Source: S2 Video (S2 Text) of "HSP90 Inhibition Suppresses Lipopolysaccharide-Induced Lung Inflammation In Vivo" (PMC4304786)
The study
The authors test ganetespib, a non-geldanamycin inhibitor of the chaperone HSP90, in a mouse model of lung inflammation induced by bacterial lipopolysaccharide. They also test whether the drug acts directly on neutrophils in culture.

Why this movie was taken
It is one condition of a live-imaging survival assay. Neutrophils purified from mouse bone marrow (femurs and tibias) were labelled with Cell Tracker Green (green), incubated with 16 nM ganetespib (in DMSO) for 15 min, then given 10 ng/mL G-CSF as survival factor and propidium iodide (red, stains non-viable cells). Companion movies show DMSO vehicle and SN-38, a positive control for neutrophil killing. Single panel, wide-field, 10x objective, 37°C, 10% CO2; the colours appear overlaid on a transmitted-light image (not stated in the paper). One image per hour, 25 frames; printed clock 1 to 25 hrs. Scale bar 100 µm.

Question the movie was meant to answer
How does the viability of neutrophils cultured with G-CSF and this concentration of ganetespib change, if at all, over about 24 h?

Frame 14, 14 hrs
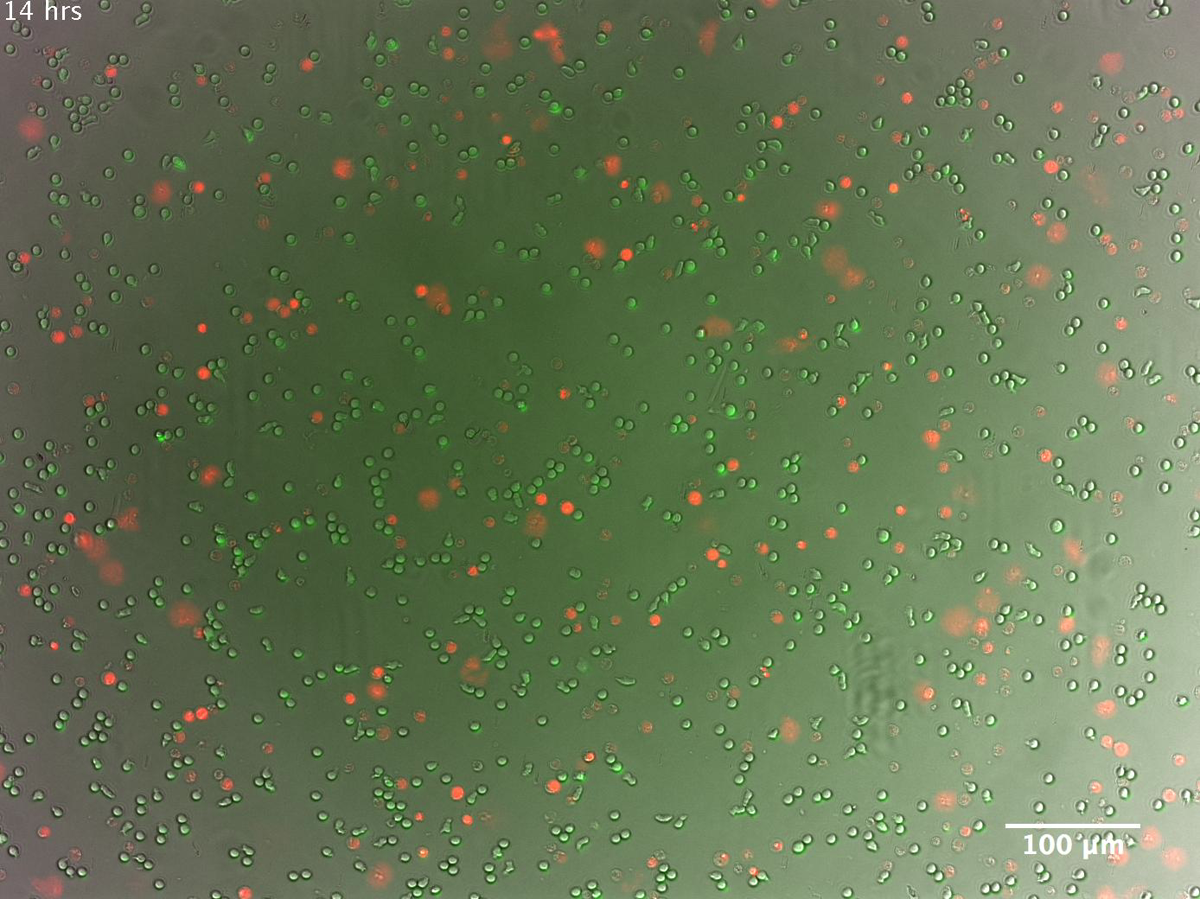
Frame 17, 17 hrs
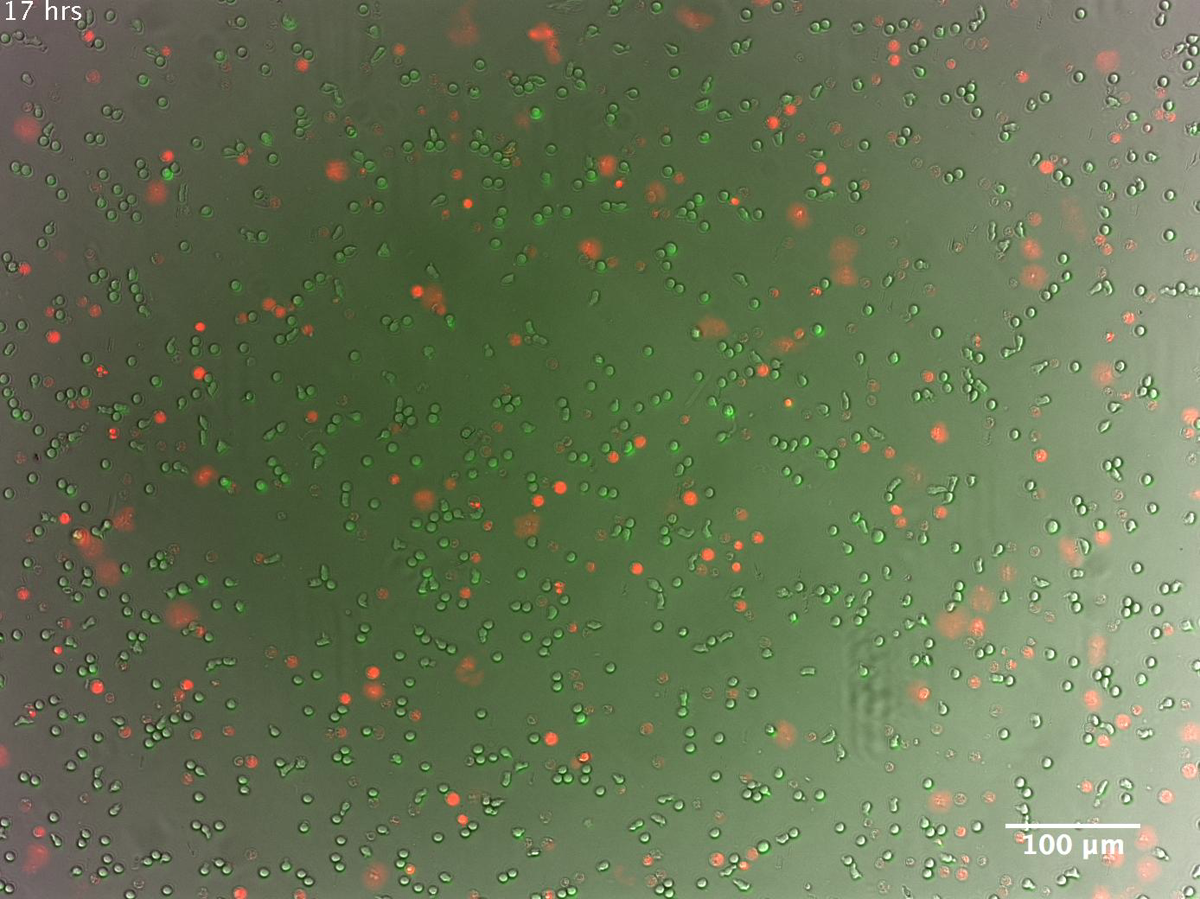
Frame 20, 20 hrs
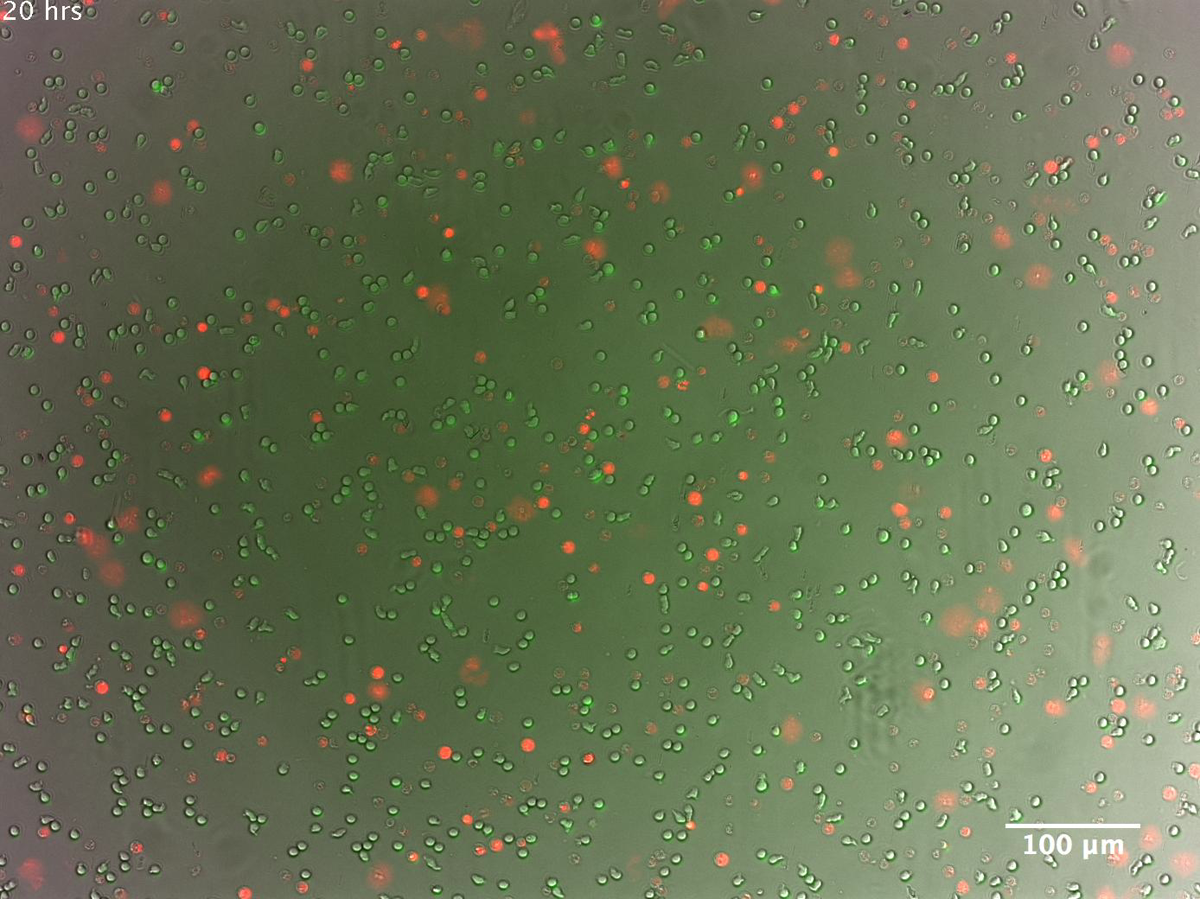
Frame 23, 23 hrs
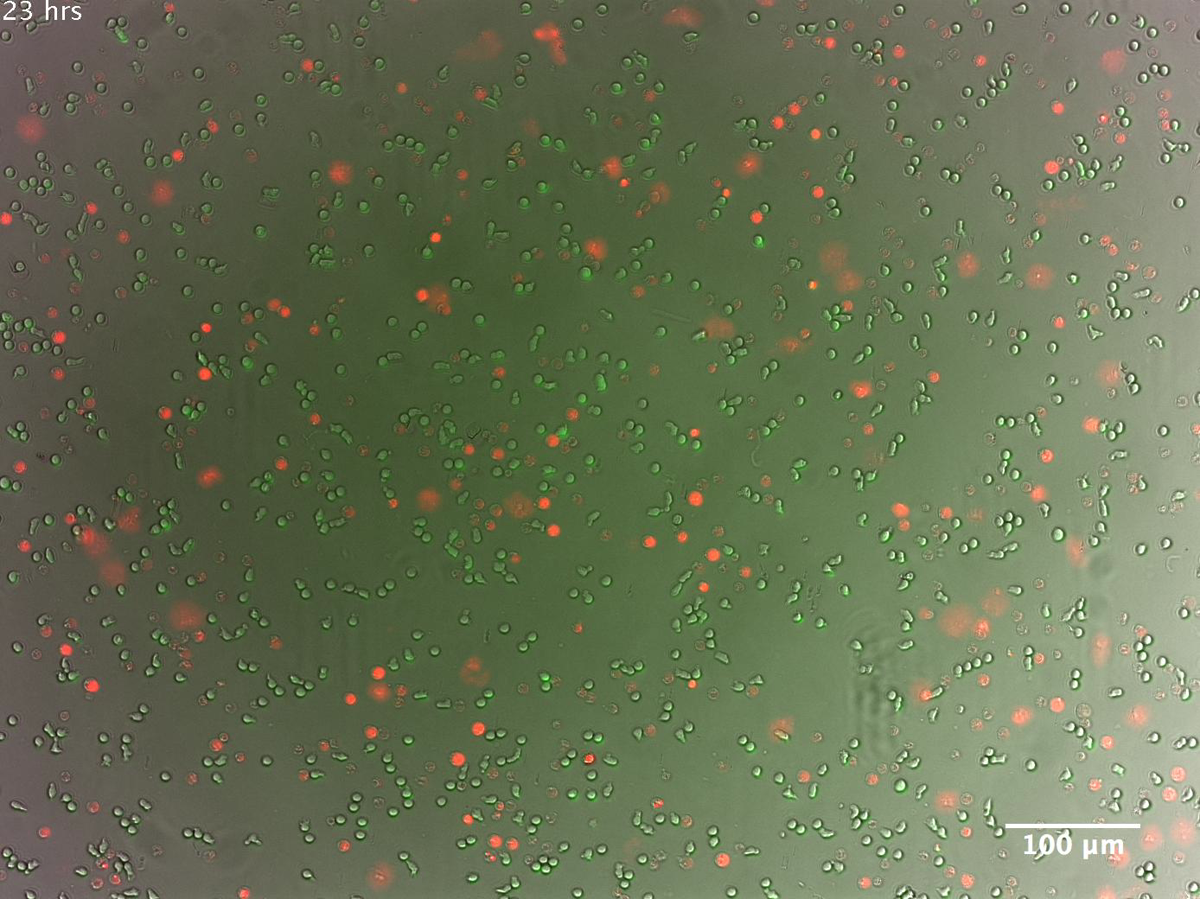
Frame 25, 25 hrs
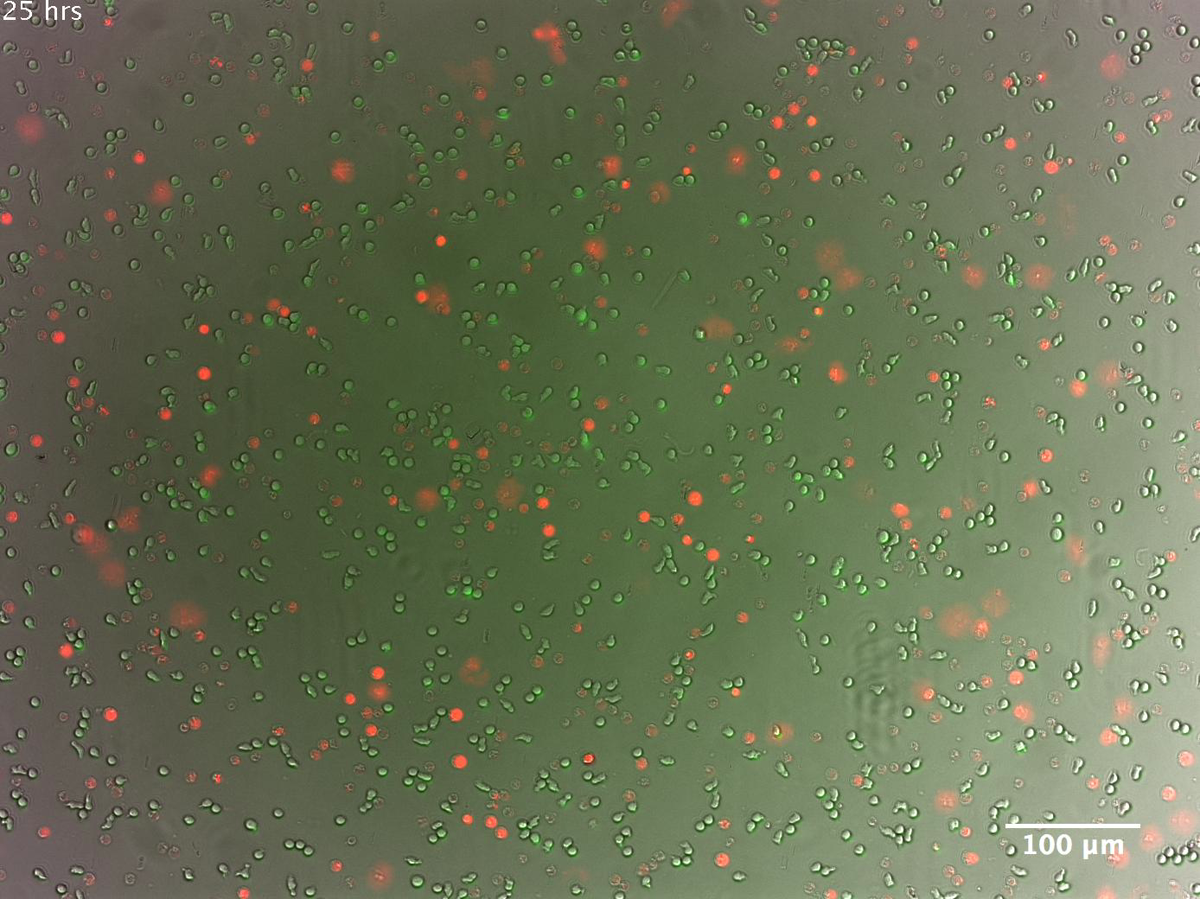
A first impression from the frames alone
A small body carrying both propidium and Cell Tracker signal persists for hours and travels among the survivors. A compact, very small body with overlapping propidium and Cell Tracker signal appears in every frame from 17 to 25 h. If it is one object, it moves roughly 80-100 µm between 17 and 21 h, then wanders locally while nearby hazy corpses hold still. Most corpses lose Cell Tracker, and small speckled nuclei usually fade within an hour or two, so both its persistence and its double signal are unusual. Inference: a living neutrophil may have taken up or stuck to a nuclear fragment and be carrying it. In other work neutrophils can ingest apoptotic bodies and debris. A shrunken, sealed apoptotic cell pushed by neighbours is the main alternative. If uptake occurs, neutrophils would be clearing some of their own dead, and some lost propidium signal would be removal rather than DNA loss.

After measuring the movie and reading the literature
A lone dead-cell remnant drifts, apparently not carried
One small remnant of a dead neutrophil keeps both a cell dye and the death dye for hours while wandering among survivors, but it overlaps no living cell in any of the nine hourly images, and dead bodies also wander in a dish where most cells are dead, so carriage by a living cell is not shown.

The observation holds for one body. It is compact, 5-6 µm wide, PI-positive and weakly green in 9 of 9 frames from 17 to 25 h, and by eye can be followed back to frame 6, about 19 h in all. It moves about 107 µm between 17 and 21 h, with hourly steps of 25 µm rms over the whole trace; frame drift is at most 3 µm. The yellow core is partly transmitted light with clipped red, but green above blue stays raised in 20 of 20 frames. Identity between hourly frames is by eye; automatic linking broke the path.

Carriage by a living cell is not supported. In 0 of 9 frames does a live-cell outline enclose the body. In 8 of 9 it stands clearly apart; in frame 20 a live cell lies beside it and may touch. My automatic proximity score agreed, but missed a contact plainly visible in another movie, so I discard it. Brief contacts remain untestable at one image per hour.

Movement does not require a carrier. In SN-38, where about 90% of cells end PI-positive, 24 of 86 time-matched compact PI bodies move at least 25 µm/h rms, against 27 for the target. Stuck bodies read 0.6-3 µm/h. A diffusion estimate, assuming threefold slowing near the floor, gives 21-25 µm/h.

Three results speak against pure diffusion. The track is persistent (turning cosine 0.34 ± 0.15; MSD rises faster than linearly). Its 4 h displacement of 67 µm is reached by only 5 of 149 SN-38 tracks. SN-38 is also an imperfect control, with a few surviving green cells and many PI spots inside larger corpses. Pushing by neighbours or weak flow may therefore contribute; neither was seen directly.

Double-signal persistent bodies also appear in three of four companion movies, including DMSO and SN-38, so nothing here is specific to ganetespib. The best reading, about 75%, is a free shrunken corpse or fragment. Why it keeps dye and gains PI slowly is inference.

The paper plots percentage of PI-positive cells in Fig 4B and does not discuss such bodies in the passages read. Neutrophil uptake of dead neutrophils is known in lung and in vitro. Isolated apoptotic bodies are reported to last 3-6 h; a labelled remnant lasting about 19 h is the only modest addition.

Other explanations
1. A living neutrophil has ingested or durably carries a nuclear fragment (about 7%). For: neutrophils do ingest apoptotic neutrophils; the path is unusually persistent. Against: 0 of 9 frames show a host around it; body smaller than a live cell. In one in vitro study, uptake needed complement-active serum; this medium had 10% FCS and its complement activity is not stated.
2. Free body intermittently pushed or briefly attached (about 35% as a contributor, compatible with the main explanation). For: persistence above SN-38, one near-contact in frame 20. Against: pushes cannot be seen at hourly intervals. Weak flow would do the same, but 13 free tracks in the main movie share only a small mean drift (-3.4, -1.9 µm/h).
3. Several objects mistaken for one (about 8% for frames 17-25; more for 6-16). For: one-hour gaps, steps up to 50 µm, automatic linkers broke the path. Against: by eye, one yellow compact candidate per frame in the neighbourhood, with similar size and red level.
4. Overlay artefact: red plus transmitted light looking yellow (true in part, about 10% as the whole story). Against: G minus B stays raised in 20 of 20 frames, although red clipping and video colour compression limit this test.

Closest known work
All read as keyword passages, not in full.
PMC12401683 (opened), nearest to the preferred reading: free apoptotic bodies are short-lived in culture, about 3-6 h, and lyse through NINJ1. Same: free dead-cell fragments outside phagocytes. Differs: macrophage-derived; here one neutrophil remnant stays compact and labelled for about 19 h by my trace.
PMC1716176 (opened), nearest to the first reader's reading: in LPS-inflamed mouse lung almost 50% of neutrophils at 24 h contained phagosomes, mainly with neutrophil material. Differs: enclosure shown there, not here.
PMC5302790 (opened): human neutrophils in vitro ingest labelled apoptotic neutrophils; cytochalasin D reduces the Leishmania-induced uptake; complement needed. Same: two-dye culture. Differs: flow cytometry, human cells, infection.
PMC10787834 (opened): review; GM-CSF among cytokines that raise neutrophil efferocytosis.
Left as new: only a long time course of one wandering double-dye remnant.

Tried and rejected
Automatic nearest-neighbour test: target median 17 µm against 15 for random points, but in a visibly touching case (ganetespib/GM-CSF frame 10) it returned 32 µm, so I withdrew it and use the visual count. Red bleed-through as sole source of green: disfavoured. Stage drift: rejected. Ganetespib-only effect: double-signal bodies also occur with DMSO and SN-38. First linkers favoured short steps and lost the target; a looser linker with time-matched frames was added. Nearest-neighbour displacement dropped as biased low. First coordinates for frames 9-16 were wrong by a panel offset, corrected in a check. The strict colour threshold found the body in only some frames. One SN-38 montage row jumped between objects and is not used.

